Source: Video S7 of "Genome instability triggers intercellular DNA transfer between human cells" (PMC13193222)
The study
The authors induce genome instability in cultured human cells and follow what becomes of nuclear DNA that is mislocalized to the cytoplasm, for example in micronuclei.

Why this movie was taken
To follow labelled chromatin with cell boundaries clearly outlined. Two populations of hTERT-immortalized human RPE-1 epithelial cells, one expressing H2B-GFP (chromatin, green) and one H2B-mCherry (chromatin, red), are co-cultured. Both also express CAAX-Halo, a plasma membrane marker (cyan). Cells were probably treated with CENP-E and Mps1 inhibitors to cause chromosome segregation errors, though this is not stated for this movie; no cytochalasin D. The two panels appear to show the same field, with the membrane signal displayed much brighter on the right. A white arrowhead marks the authors' site of interest. The printed clock runs from 0 to 160 min, apparently about 10 min per frame. Scale bar 10 µm.

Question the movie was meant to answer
Where is the H2B-labelled chromatin relative to the cell outlines, and does its position change over time?

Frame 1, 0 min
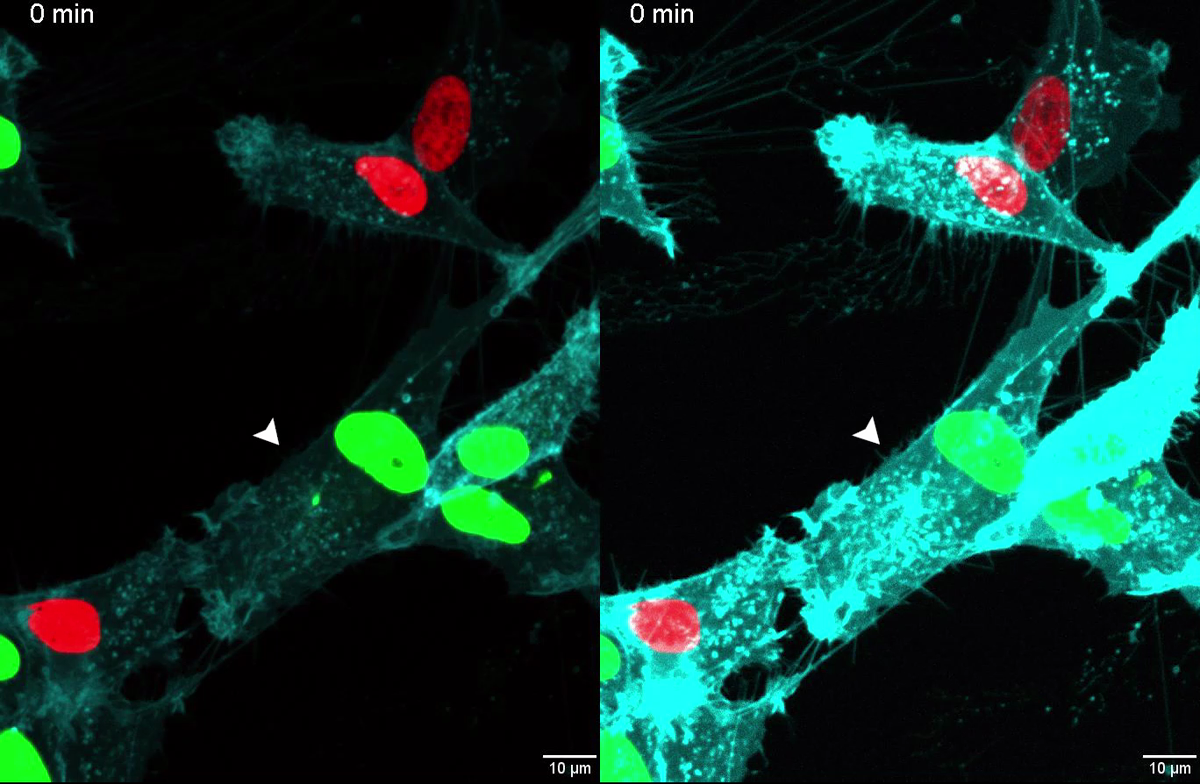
These are RPE-1 epithelial cells, which normally keep their chromatin in one nucleus and, at low density, spread and crawl as individuals while touching neighbours. H2B is built into nucleosomes, so H2B-GFP and H2B-mCherry report chromatin and also tag which population it came from. CAAX-Halo is anchored in the inner leaflet of the plasma membrane, outlining each cell along with its ruffles, thin protrusions and, probably, endocytic vesicles. When a chromosome lags in mitosis, it can be packaged apart from the main nucleus as a micronucleus. The experiment asks where such chromatin sits relative to the cell border, and whether it stays there; two tags would reveal chromatin in a cell of the other population.

The cells whose nuclei are in view are in interphase, with smooth oval nuclei and no condensed chromosomes. Near the arrowhead, an H2B-GFP cell carries a small H2B-GFP body, 2-3 µm long, in its cytoplasm, well apart from its nucleus and inside the membrane outline. A second H2B-GFP cell has a larger one, about 4 µm long. Both are probably micronuclei or chromatin fragments, but no envelope marker shows whether they are enclosed, and overlapping cells could hide their true owner. The arrowed cell faces one H2B-mCherry neighbour through ruffled, finger-like edges. On its other side it is already joined to a second, upper H2B-mCherry cell: a straight CAAX-labelled thread spans the roughly 34 µm of bare substrate between their margins. Branched networks of fine threads nearby are probably retraction fibres left by migrating cells.

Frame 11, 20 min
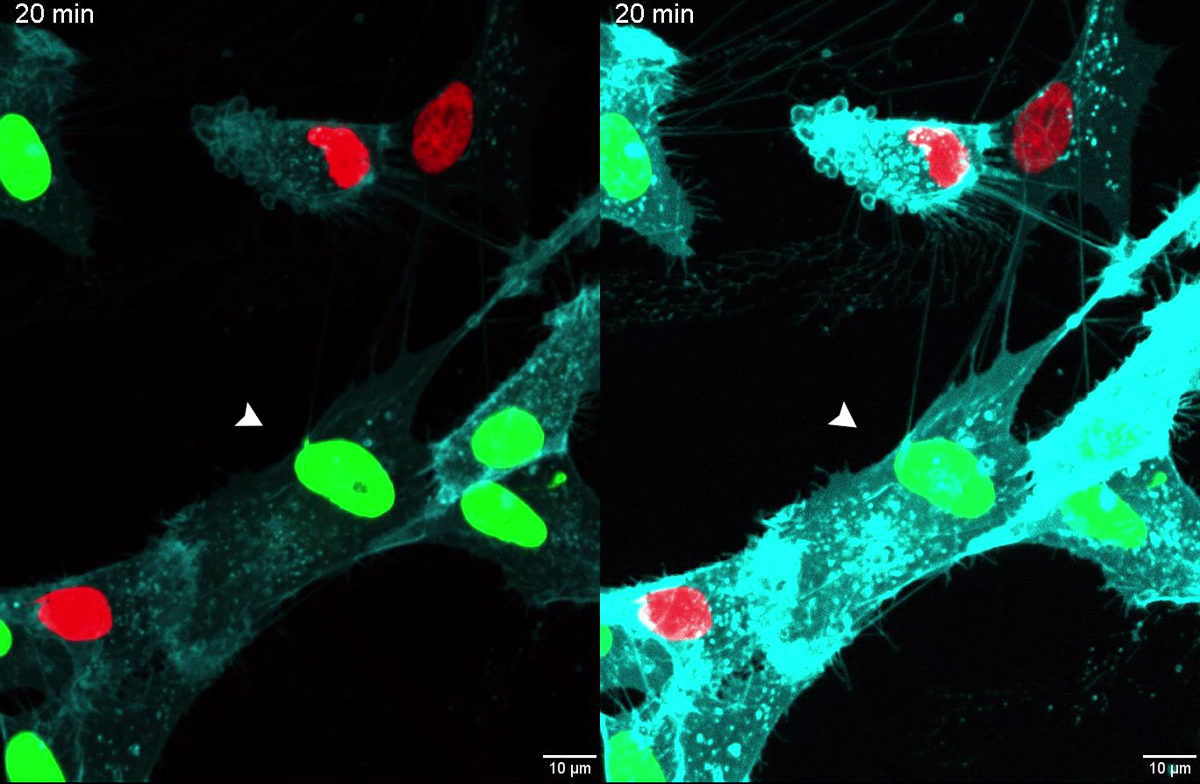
The arrowed cell's H2B-GFP body has been carried from deep cytoplasm to the cell's free margin, at the foot of the membrane thread that leads to the upper H2B-mCherry cell. It first comes to lie beside the nucleus, by 10 min, and by 20 min it is a small point between the nucleus and the plasma membrane, where the thread leaves the cell. The thread's foot also slides roughly 10 µm along the margin, so fragment and foot converge. Meanwhile the nucleus moves about 8 µm the other way, toward the lower H2B-mCherry neighbour, as the cell's front closes the gap and its rear thins to a strand. The body is thus mobile and not simply following the nucleus. Cytoskeletal transport or flow around the advancing nucleus could explain this; the movie separates neither. It remains at or inside the CAAX outline, with no sign of release. The second H2B-GFP body stays near its nucleus.

The upper H2B-mCherry cell, at the thread's other end, detaches its tail, mostly after 10 min, leaving taut retraction fibres, and the thread lengthens from about 34 to 43 µm. Its nucleus becomes indented and bent, probably squeezed by actomyosin contraction of the rear.

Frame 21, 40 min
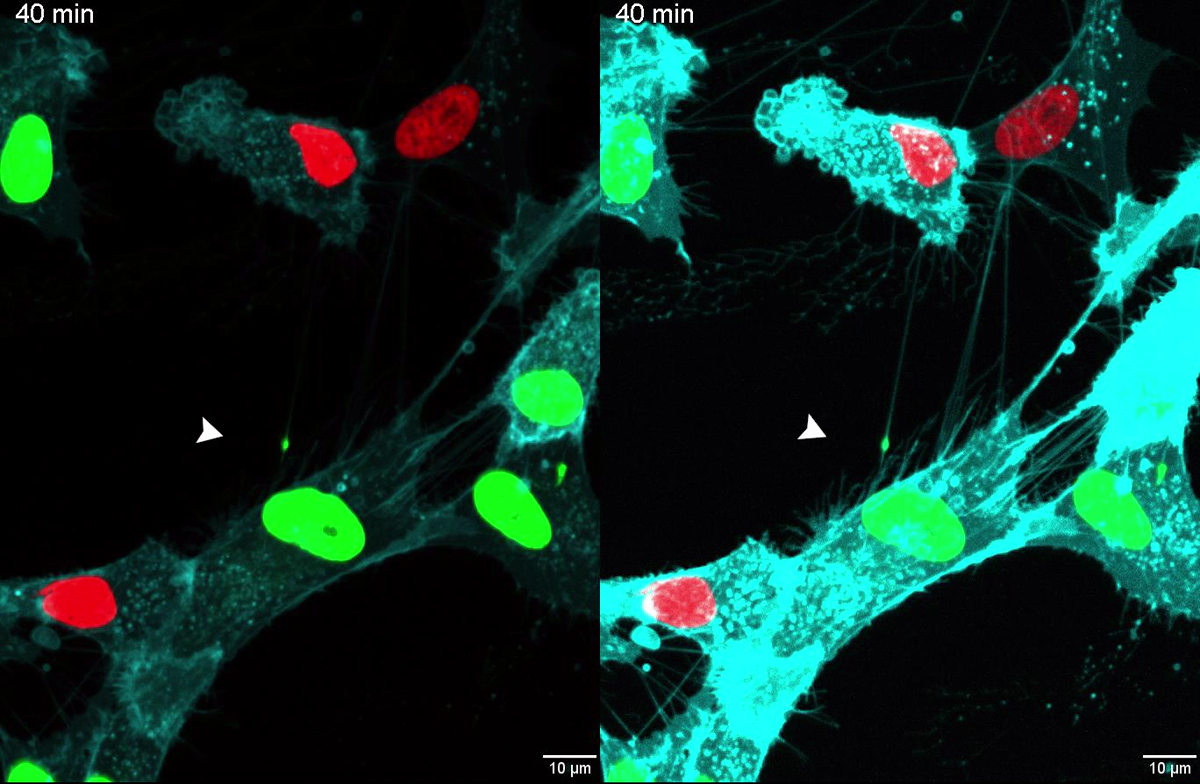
The arrowed cell is pulling its body away and leaving the H2B-GFP fragment behind on a membrane thread. At 20 min the fragment sat against the nucleus at the free margin. By 30 min it sits at the base of the thread, and by 40 min it lies about 9 µm along the thread from the main cell edge. The nucleus moves roughly 10 µm away while the fragment shifts only a few micrometres, so most of the separation comes from the cell retracting. The lamella drawing back into a fringe of fine fibres supports this. The fragment is probably held in a swelling of the thread, anchored by adhesion or tension: CAAX-labelled membrane tapers from it both toward its own cell and away from it.

This chromatin has left the cell body but is not shown to be released. The thread still spans to the upper H2B-mCherry cell, whose margin is about 39 µm from the fragment, so it joins the two cells in projection, though whether their cytoplasms connect is unresolved. No transfer is visible. The second H2B-GFP body stays in its cell's cytoplasm. The bent H2B-mCherry nucleus partly regains its shape, suggesting relief from squeezing.

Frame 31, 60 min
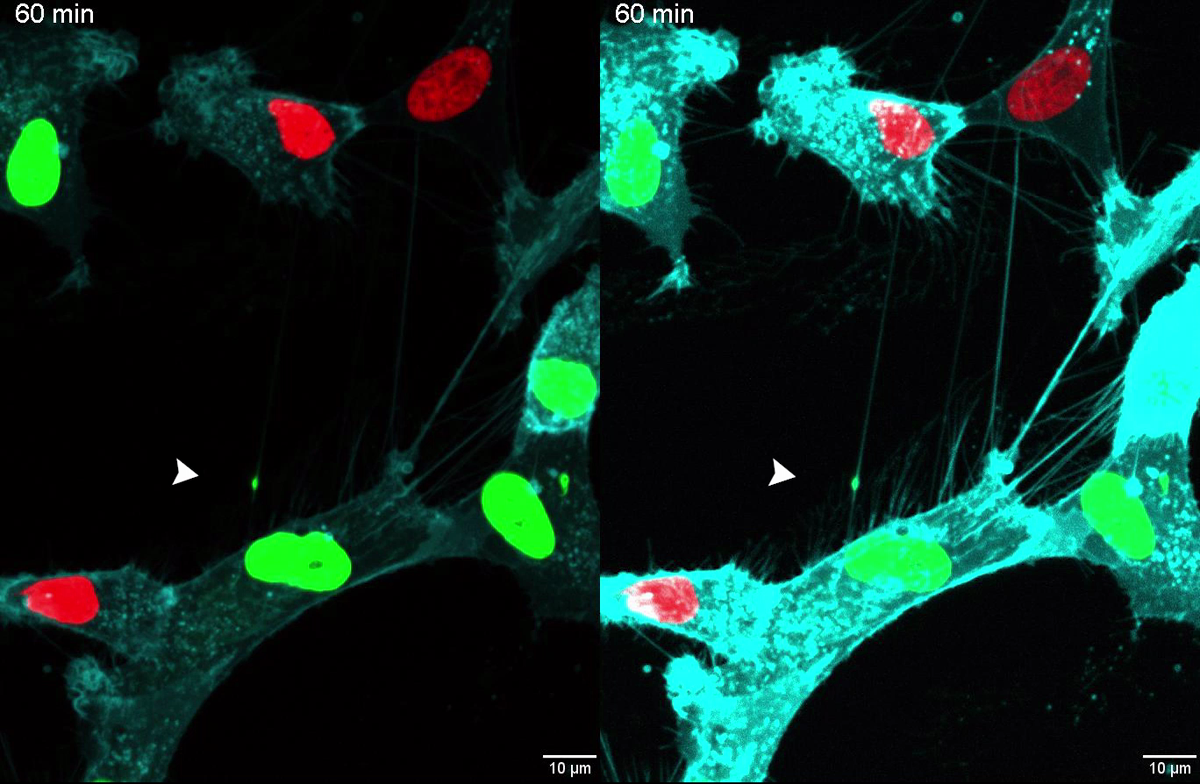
The H2B-GFP fragment now travels with its presumed parent cell instead of being left behind. Fragment and nucleus both move roughly 8-9 µm over these 20 minutes, keeping about 16-18 µm apart, and the fragment stays about 10 µm along the thread from the main cell margin. CAAX-labelled membrane still tapers from both sides of it and reaches the GFP cell, which supports a tethered fragment rather than a free one. Fragment and thread shift sideways together, arguing against the substrate adhesion suggested earlier; a suspended, taut thread towed by its cell fits better.

The thread still runs to the upper H2B-mCherry cell, and the span lengthens from about 48 to 66 µm as the cells separate. The fragment lies farther from that cell than before, so no transfer is visible. On a thicker neighbouring strand, an H2B-negative membrane swelling slides to the GFP cell's margin, showing that such swellings can travel. The GFP nucleus becomes elongated and notched, probably under tension in the stretched cell. The second H2B-GFP body stays in the cytoplasm.

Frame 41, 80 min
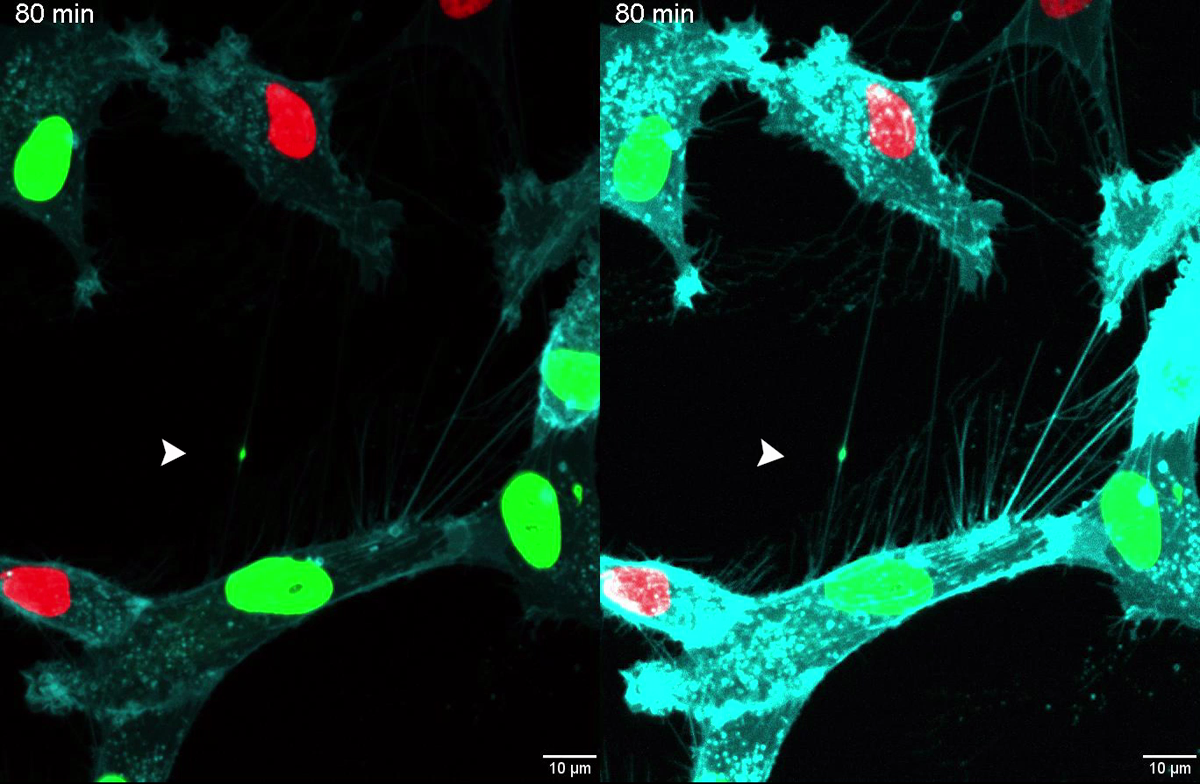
The H2B-GFP fragment now moves away from its presumed parent cell, toward the H2B-mCherry cell at the thread's far end. It advances about 6 µm, mostly before 70 min, while the GFP nucleus moves 5-6 µm the other way, widening their separation from about 17 to 26 µm. Towing by the parent cell, proposed at 60 min, therefore cannot explain this step. The fragment could be sliding along the thread through cytoskeletal transport or flow, or the thread could be drawing out of the GFP cell with the fragment in it; without a reference mark on the thread, these look alike.

The fragment tapers into CAAX-labelled membrane at both ends, as expected for cargo in a swelling, but it is still over 40 µm from the H2B-mCherry cell, so there is no transfer. A neighbouring thread kinks by 70 min and its far part is lost from view by 80 min, suggesting such links are fragile. The GFP nucleus loses its notch, probably as local stress eases.

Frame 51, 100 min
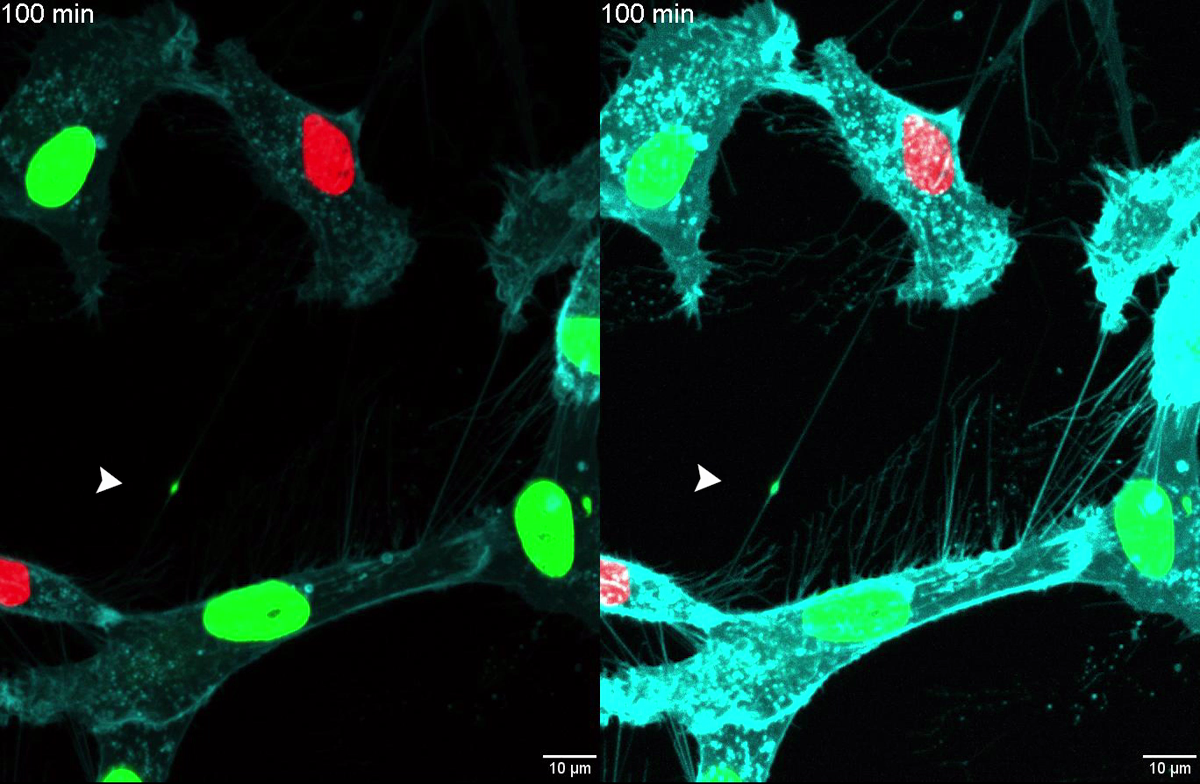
The thread carrying the H2B-GFP fragment swings sideways while staying straight, so the fragment is probably being moved by its tether rather than travelling along it. The fragment shifts about 14 µm, faster before 90 min, while the thread's foot moves nearly 20 µm along the margin of the lower cells and its upper end only about 6 µm. A point about two thirds of the way down a thread swinging about its upper end would move by a similar amount. The fragment-to-foot distance stays near 25 µm, so any sliding along the thread is small. The whole span crosses the retraction fibres without kinking, as expected of a taut tether held above the substrate.

Meanwhile, the upper H2B-mCherry cell broadens its lamella and migrates, its nucleus moving about 9 µm, and the span on that side lengthens by roughly 7 µm. The fragment's earlier approach to this cell is therefore reversed. The foot now lies near the junction between the GFP cell and its H2B-mCherry neighbour, so which cell anchors it is uncertain. The fragment still tapers into CAAX-labelled membrane at both ends, with no sign of release or transfer.

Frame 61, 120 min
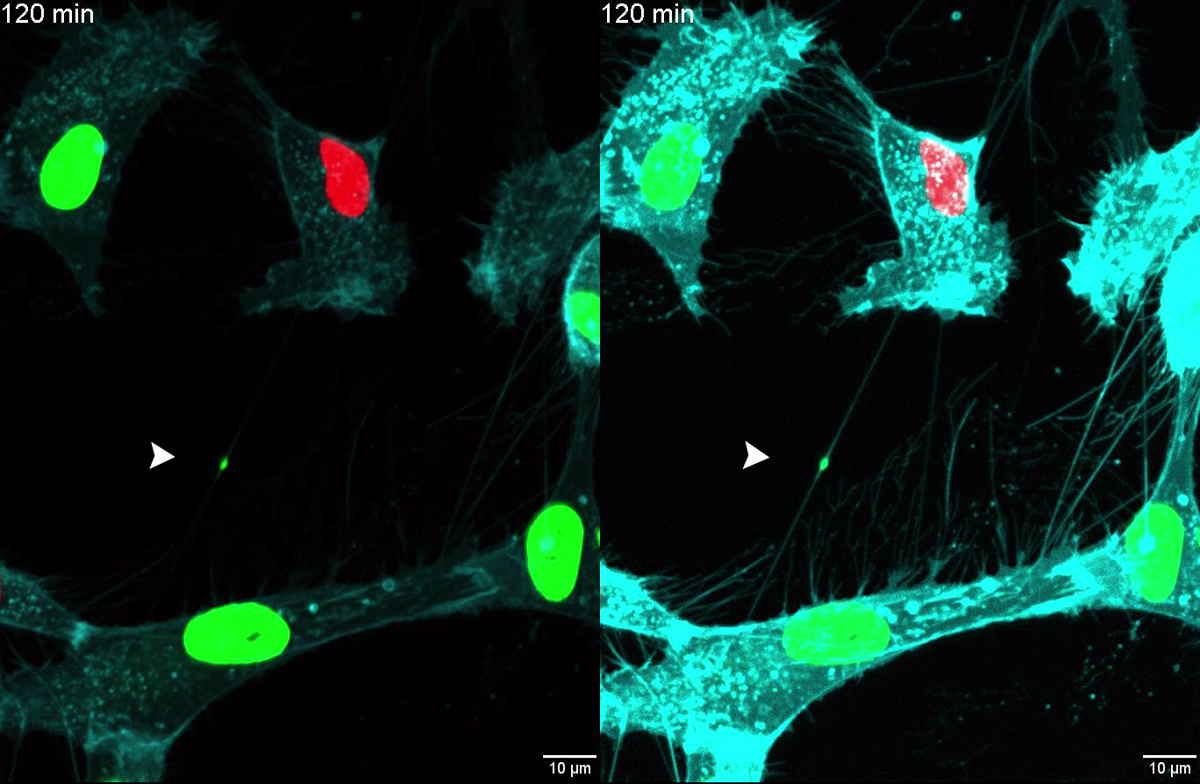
The H2B-GFP fragment now shifts along the link between the two cells, toward the upper H2B-mCherry cell, while the link swings back. It drifts about 4 µm farther out by 110 min, then moves about 15 µm by 120 min: some 12 µm in the thread's own direction and 8 µm sideways with it, as the foot slides back about 10 µm along the lower margin. Its distance to the foot grows from about 25 to 34 µm, which swinging alone cannot produce. Either the fragment slides inside the thread, or the thread shifts as a whole, taken up at one end and paid out at the other.

The H2B-mCherry cell also comes to meet it. It spreads a lamella sideways over the upper stretch of the thread, so the exposed span shortens from roughly 82 to 67 µm and the fragment's distance to the cell, measured along the thread, falls from about 57 to 33 µm. Much of this approach is the recipient's spreading, not fragment travel. The cell meanwhile pulls its rear off its upper H2B-GFP neighbour, leaving fine fibres between them.

The foot now appears to lie on the GFP cell's margin, supporting that cell as the anchor. The fragment still tapers into CAAX-labelled membrane at both ends, with no release or transfer.

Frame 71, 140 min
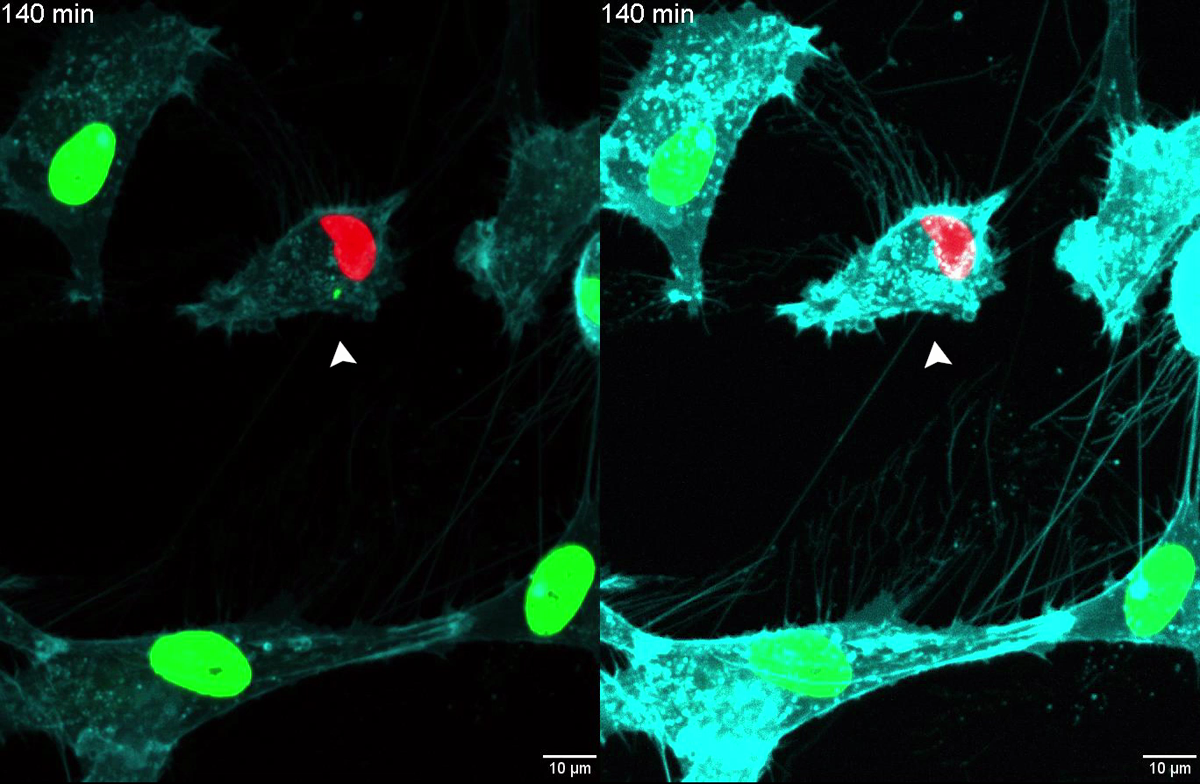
The H2B-GFP fragment has crossed the link and now lies within the outline of the H2B-mCherry cell, the first evidence for chromatin passing between cells. Within 10 min, it disappears from mid-thread and an H2B-GFP point appears at that cell's lower margin, about 34 µm away, exactly where the thread meets the cell. By 140 min the point lies about 5 µm farther in, close to the H2B-mCherry nucleus. The cell did not simply advance over it, since its margin there moved only about 3 µm.

The thread still spans to the GFP cell at similar or slightly greater length, without its swelling. This favours the fragment sliding along it, probably by motor transport, cortical flow or membrane flow, though rapid reeling in remains possible. At both 130 and 140 min the fragment lies on the straight continuation of the thread. In this projection, it could therefore still be in a stretch of thread running over or under the cell, as well as in the cytosol, in an engulfed compartment or on the cell surface.

The recipient's rear draws in as its nucleus moves about 13 µm toward the thread side, mostly before 130 min, and becomes notched. Rounded, CAAX-outlined bulges, probably blebs or ruffles, form along the margin, consistent with contraction.

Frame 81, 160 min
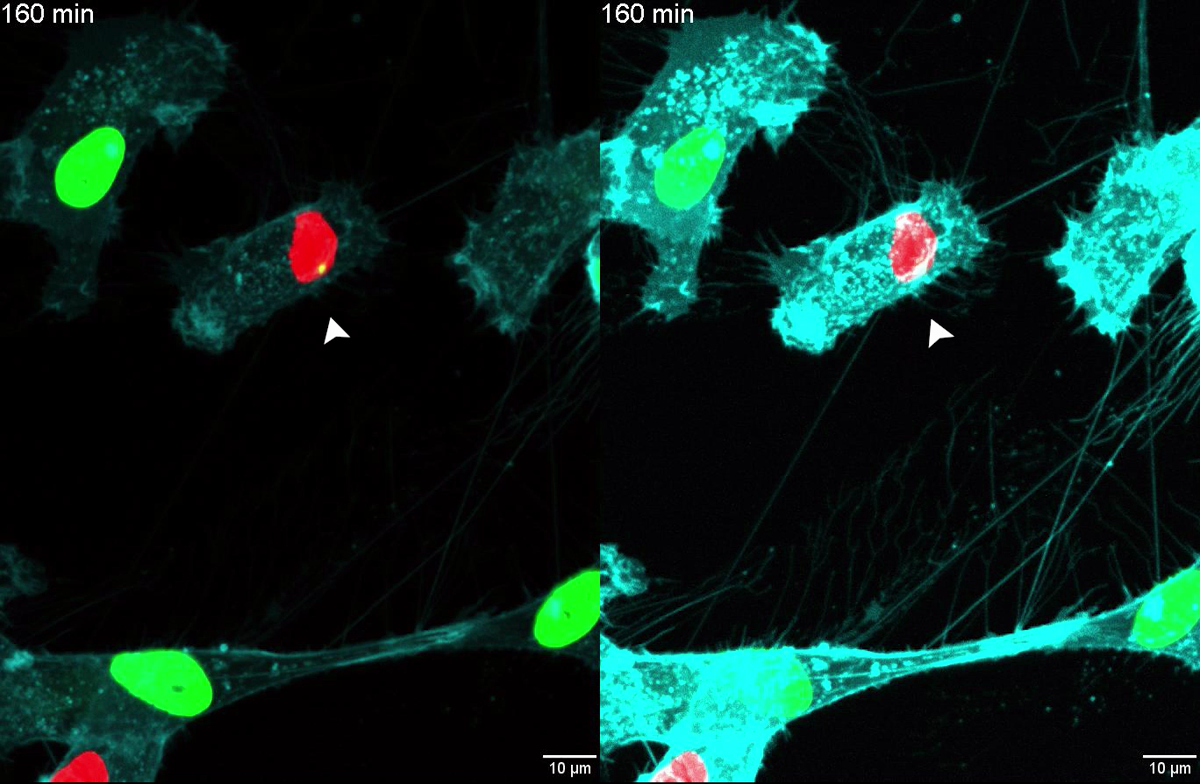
The H2B-GFP fragment has settled against the H2B-mCherry cell's nucleus. The distance from the fragment to the nuclear centre falls from about 9 µm to 5-6 µm by 150 min and 4-5 µm by 160 min, and the two signals now overlap at the nuclear edge. The nucleus moves about 7 µm sideways, mostly before 150 min, and the fragment goes with it. Until 150 min, however, the thread shifts sideways too and the fragment stays on its straight continuation, so it could still have been held by the thread. Only at 160 min does it lie off that line, by 2-3 µm, while remaining at the nuclear rim. This separation from the thread's axis fits inward carriage by retrograde flow or motor-driven transport, though attached or engulfed material remains possible. Overlap cannot show entry into the nucleus; in interphase, the nuclear envelope normally bars chromatin of this size.

The recipient contracts into a compact form, leaving fine fibres, then respreads by 160 min as its nucleus rounds and the marginal bulges disappear. The empty thread still leaves its lower margin toward the GFP cell, further favouring sliding over reeling in.

Overall, the H2B-GFP chromatin moved from one cell's cytoplasm, along a membrane link, into another cell's outline, and was still there 30 min after arrival.

